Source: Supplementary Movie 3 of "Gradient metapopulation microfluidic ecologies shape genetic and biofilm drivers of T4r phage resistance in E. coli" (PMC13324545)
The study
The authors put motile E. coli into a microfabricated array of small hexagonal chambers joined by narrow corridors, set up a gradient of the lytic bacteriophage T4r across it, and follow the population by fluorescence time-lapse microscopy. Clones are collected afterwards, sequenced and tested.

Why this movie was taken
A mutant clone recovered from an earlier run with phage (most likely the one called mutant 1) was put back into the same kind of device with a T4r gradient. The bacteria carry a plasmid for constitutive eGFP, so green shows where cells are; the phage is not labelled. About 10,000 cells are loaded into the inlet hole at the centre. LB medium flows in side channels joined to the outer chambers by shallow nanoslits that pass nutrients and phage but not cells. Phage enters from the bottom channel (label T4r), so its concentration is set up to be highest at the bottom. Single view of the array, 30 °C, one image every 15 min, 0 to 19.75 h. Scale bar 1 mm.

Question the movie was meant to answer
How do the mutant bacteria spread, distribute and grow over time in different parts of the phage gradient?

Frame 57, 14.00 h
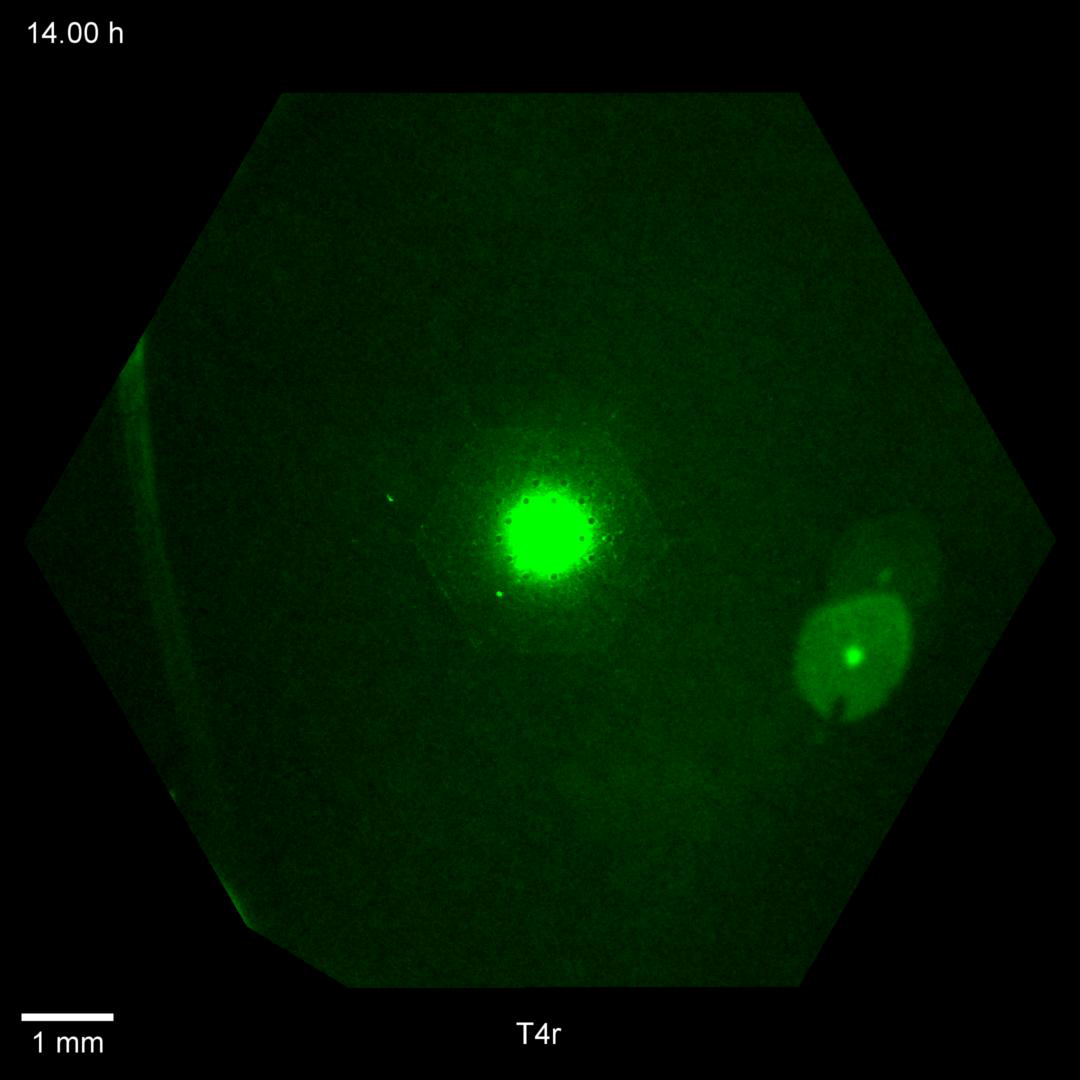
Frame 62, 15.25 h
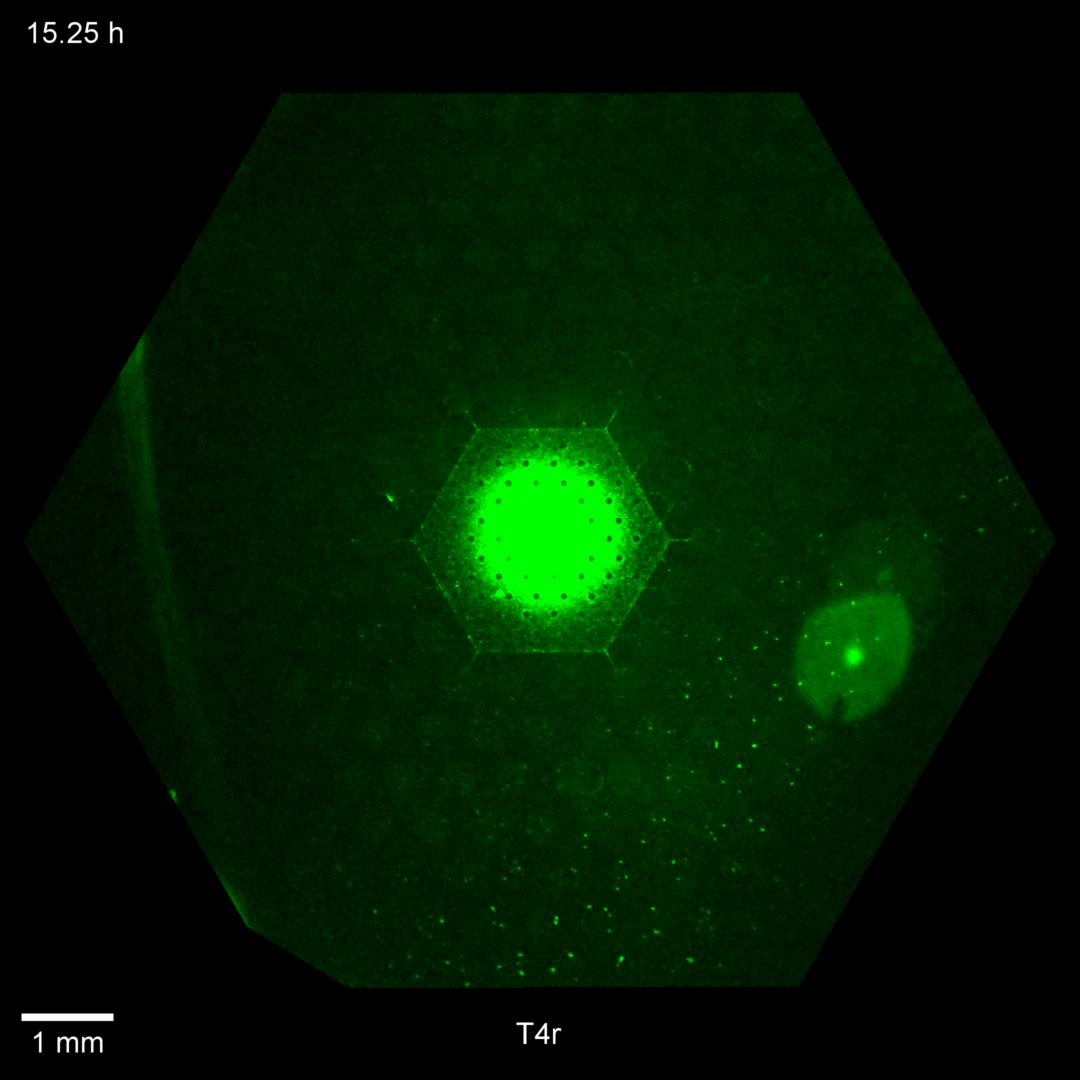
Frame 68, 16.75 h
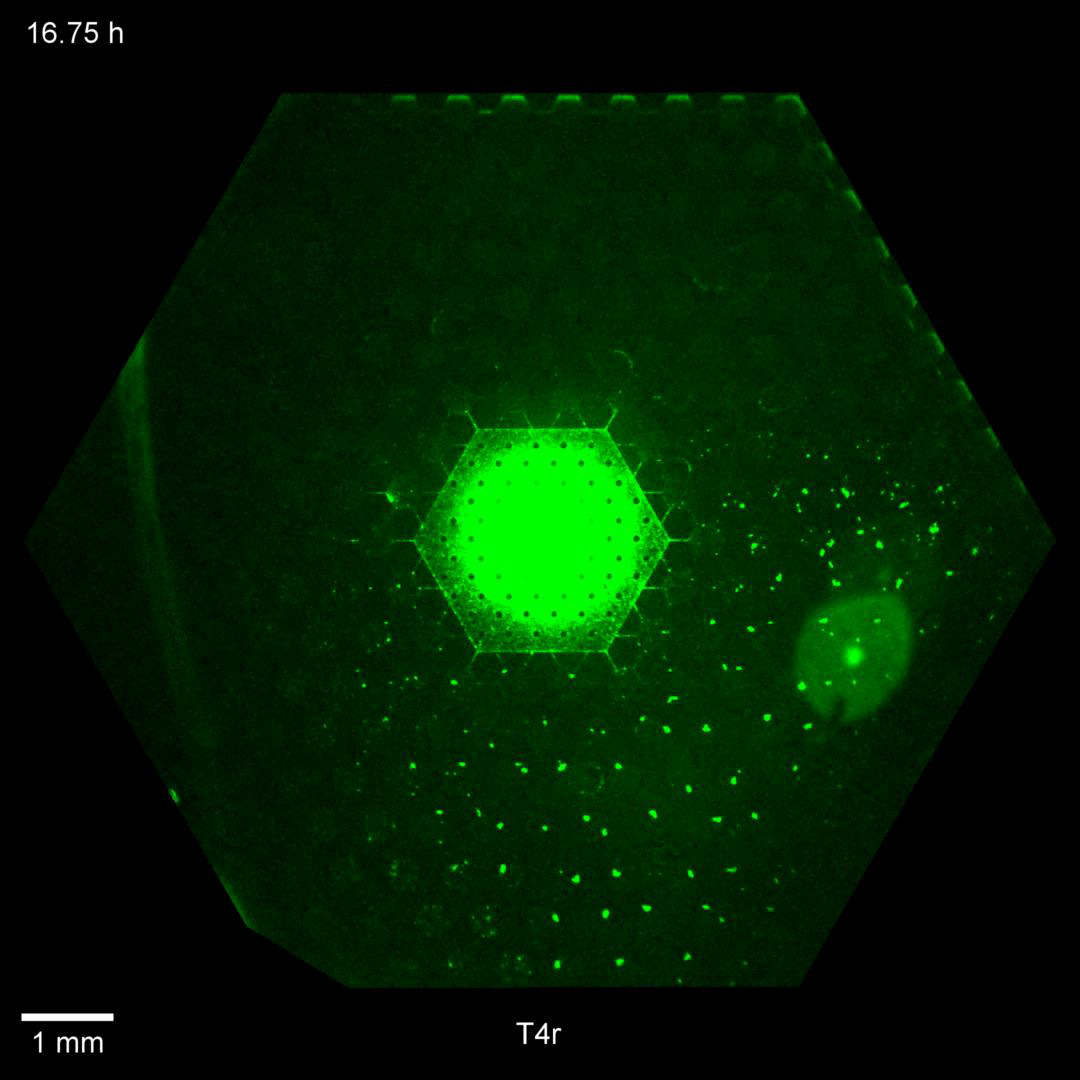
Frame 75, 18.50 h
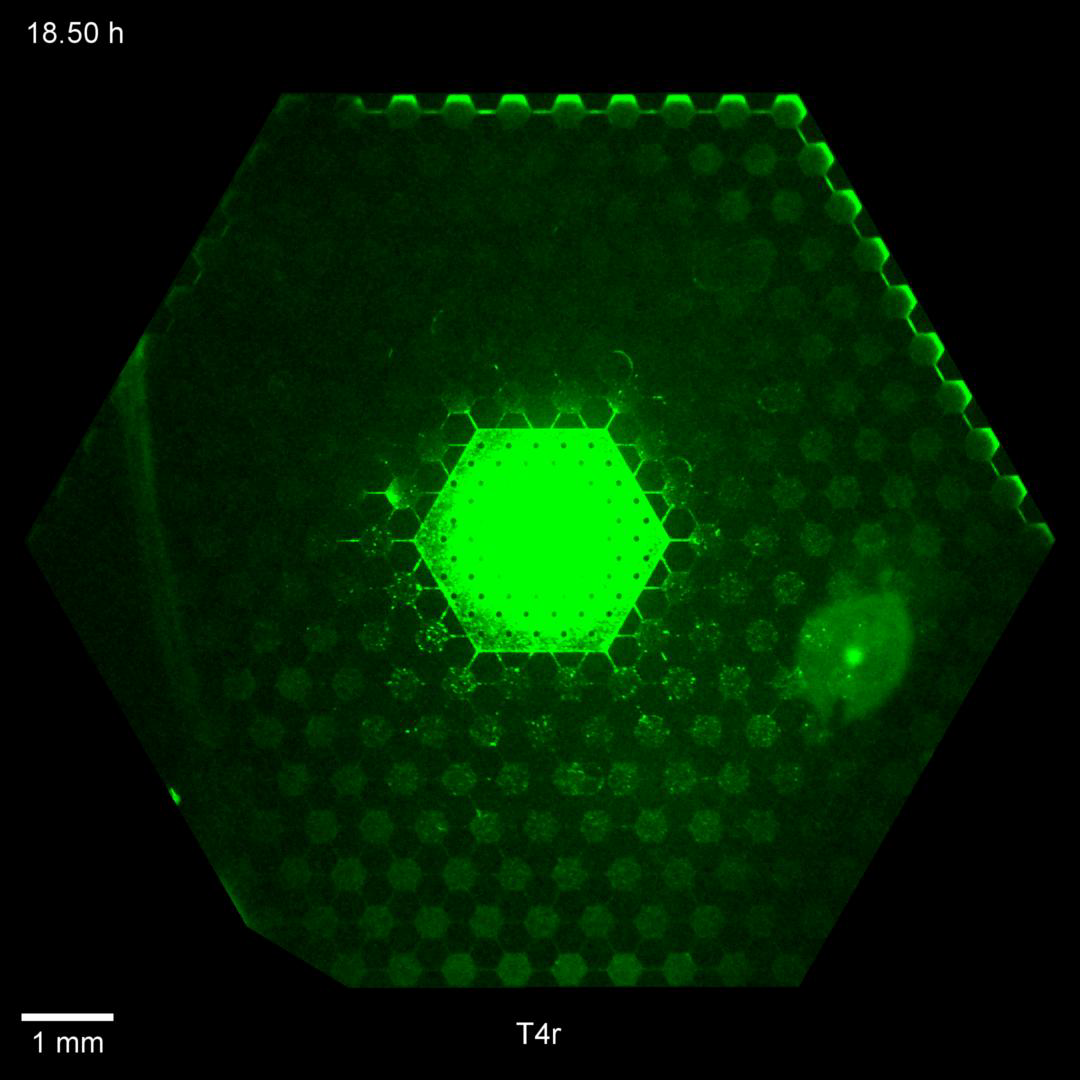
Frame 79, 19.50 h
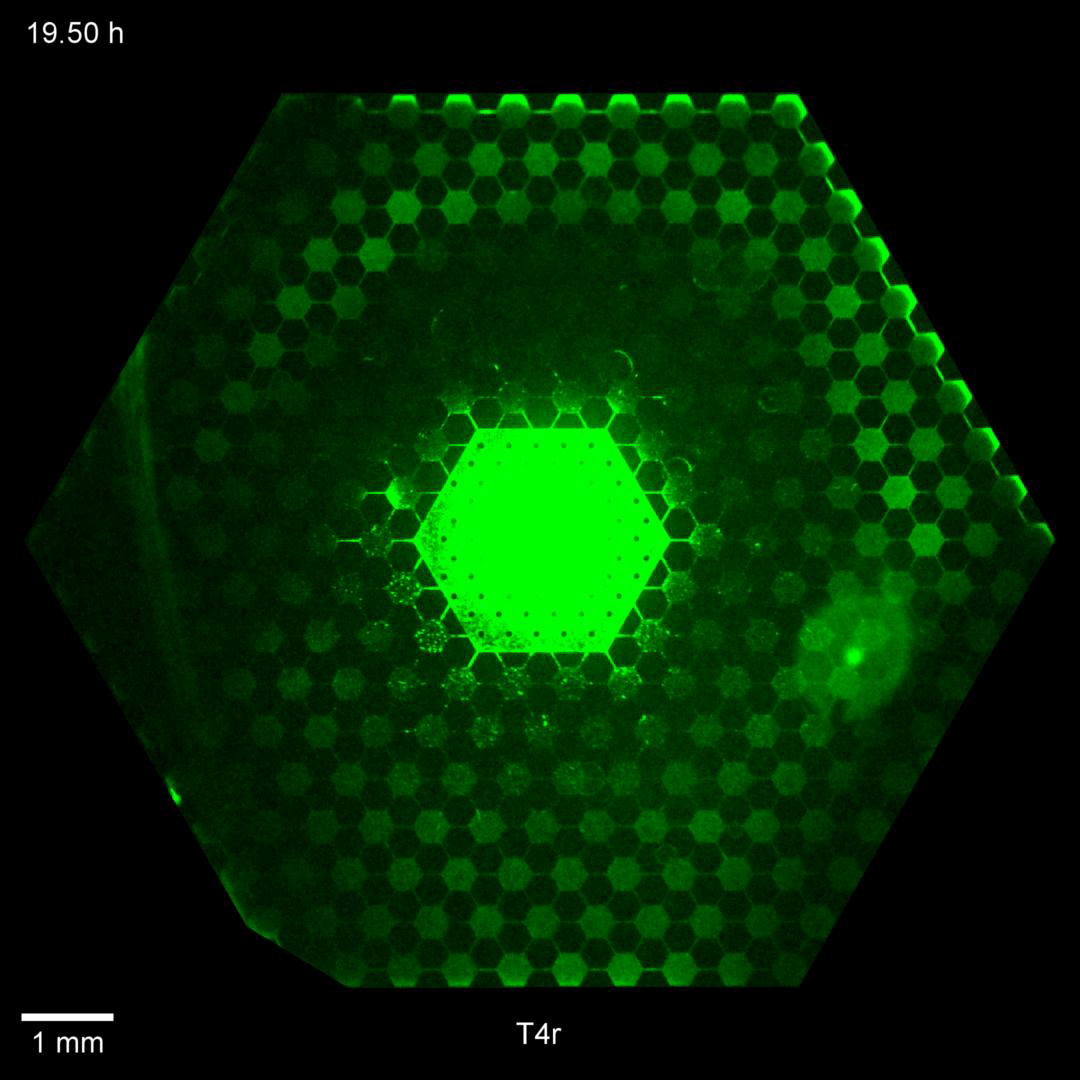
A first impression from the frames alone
Reversible, chamber-scale aggregation on the phage side only: cells condense to about one clump per chamber, then break up. Seen: many faint specks appear near the T4r edge at about 15.00 h, become fewer and brighter clumps at about chamber spacing by 16.25 to 16.75 h, then fragment into clusters of small specks (17.25 to 18.00 h) and give way to an even eGFP glow (18.50 h). The far half shows almost none. Established: E. coli can aggregate by AI-2 chemotaxis with Ag43 adhesion and later disperse. Inference: each corridor-linked chamber may act as one collecting basin. Restriction to the side set up with more T4r raises the possibility that phage, phage-released debris or a surface mutation promotes clumping. Gathering and reversal are clear; the cause is not.

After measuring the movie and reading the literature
Phage-side bacteria briefly clump, then spread evenly
Bacteria in most chambers nearer the phage channel gathered within an hour into a few bright clumps per chamber and dispersed again over about two hours; the source paper already reports this, and the movie cannot say whether phage caused it.

What decides the cause is missing: no phage-free run, mock lysate, channel swap or single-cell tracking. The event itself is real, and the source paper reports it.

Between 15.0 and 16.75 h, cells on the T4r side condense from faint specks into bright clumps; by 18.5 h the clumps have broken into sprays of specks and then an even glow filling each hexagon. This rise and fall occurred in 46 of 74 scored lower chambers and 1 of 71 upper ones. Two details need correcting. The typical chamber holds two clumps, and about a third hold exactly one. The zone also includes the right corner above the midline, 10 of 10 chambers, but not the left corner, 0 of 10, although the modelled phage field is symmetric. The left held fewer cells, so this weakens the phage reading without refuting it.

Clumps brighten mainly by gathering: in 46 of 48 clumping chambers peak contrast outran total signal, 6-fold against 1.7-fold in 45 minutes. Dispersal is not net lysis, since summed lower-half signal tripled through break-up. Swimming in and out is inferred.

Is the side bias just density? At equal signal during clumping, 16 of 19 lower and 1 of 45 upper chambers clumped, and the contrast holds within each half. But the lower half was already about twice as bright before clumping. Matching on that earlier, near-noise signal is inconclusive, and all 26 of the brightest lower chambers clumped. Initial density or arrival time therefore remains a serious rival, beside phage and other contents of the T4r channel, which is always at the bottom.

Break-up is ordered in space (n=46, plane R2 0.56), but its trend with height is significant only in the right half. A diffusing signal or nutrient is a guess.

The other run, with the ancestor, shows at most a partial resemblance, in the central chamber.

The paper states that at intermediate and high titre the mutant transiently forms small clusters within each microhabitat, then dissolves into uniform growth. Fig. 5 plots it, the Movie 3 caption names it, and the 2024 preprint says the same. Independently, PMC5056481 describes chemotaxis-driven E. coli clumps that disperse after about two hours without phage. What is left is a set of measurements from one movie.

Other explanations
1. Phage or infection promotes clumping (about 35% as the source of the side bias). For: 46/74 v 1/71, and matching during clumping; the paper reads it as phage-linked. Against: modelled T4r is left-right symmetric but of 44-48 mirrored pairs 14-20 clump on the right only and 1 on the left only, with the caveat that left partners hold about a quarter of the cells; mutants grow alike with and without phage.
2. Other contents or conditions of the T4r channel (about 30%). For: T4r is always in the bottom channel and no mock lysate, purification or swap is described. Against: no direct evidence; the same left-right asymmetry.
3. Initial cell density, arrival time or device asymmetry (about 30%). For: lower half had about twice the signal before clumping (1.57 v 0.75); all 26 densest lower chambers clumped; pre-clump matching is inconclusive. Against: matching during clumping.
4. Clonal colonies growing then lysing (under 5%). Against: 46/48 kinetics and rising regional signal. The earlier '52% of clumped chambers lose over 30% of signal' is noise: the same metric gives 73% in unclumped lower and 79% in upper chambers. Local lysis in single chambers is not excluded.
5. Imaging artefact (under 2%): lattice-locked, ordered in time, also in Fig. 5.

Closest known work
PMC13324545 (opened; source): same event, described and plotted. PMC11142369 (passages opened; its 2024 preprint): same sentence, Fig. 6. PMC5056481 (passages opened): nearest independent result; motility- and chemotaxis-dependent E. coli clumps that disperse after about 2 h; no phage, gradient or chambers. PMC12873837, PMC13674483 (abstract openings only): E. coli and T4 in porous gel, chemotactic escape. PMC3789734 (abstract only): simulated collective behaviour with secreted attractant. PMC283520, PMC4573731: tried, not available. Left as new: only counts, the during-clumping density match, left-right asymmetry and partly ordered break-up, in one movie.

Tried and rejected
One clump per chamber (median 2). Current cell absence as the sole reason the far half shows no clumps. Division as the sole cause of brightening (46/48). Per-chamber 30% loss as evidence of lysis (noise; 79% in upper controls). Break-up set by density (rho -0.16, p=0.27). My earlier 'outer chambers to centre in general' narrowed: height trend not significant in the left half. My earlier 'density is not the cause' narrowed: pre-clump density inconclusive. Nearest-neighbour clump tracking: too ambiguous to prove motion. First mirror-pair script crashed, rerun.

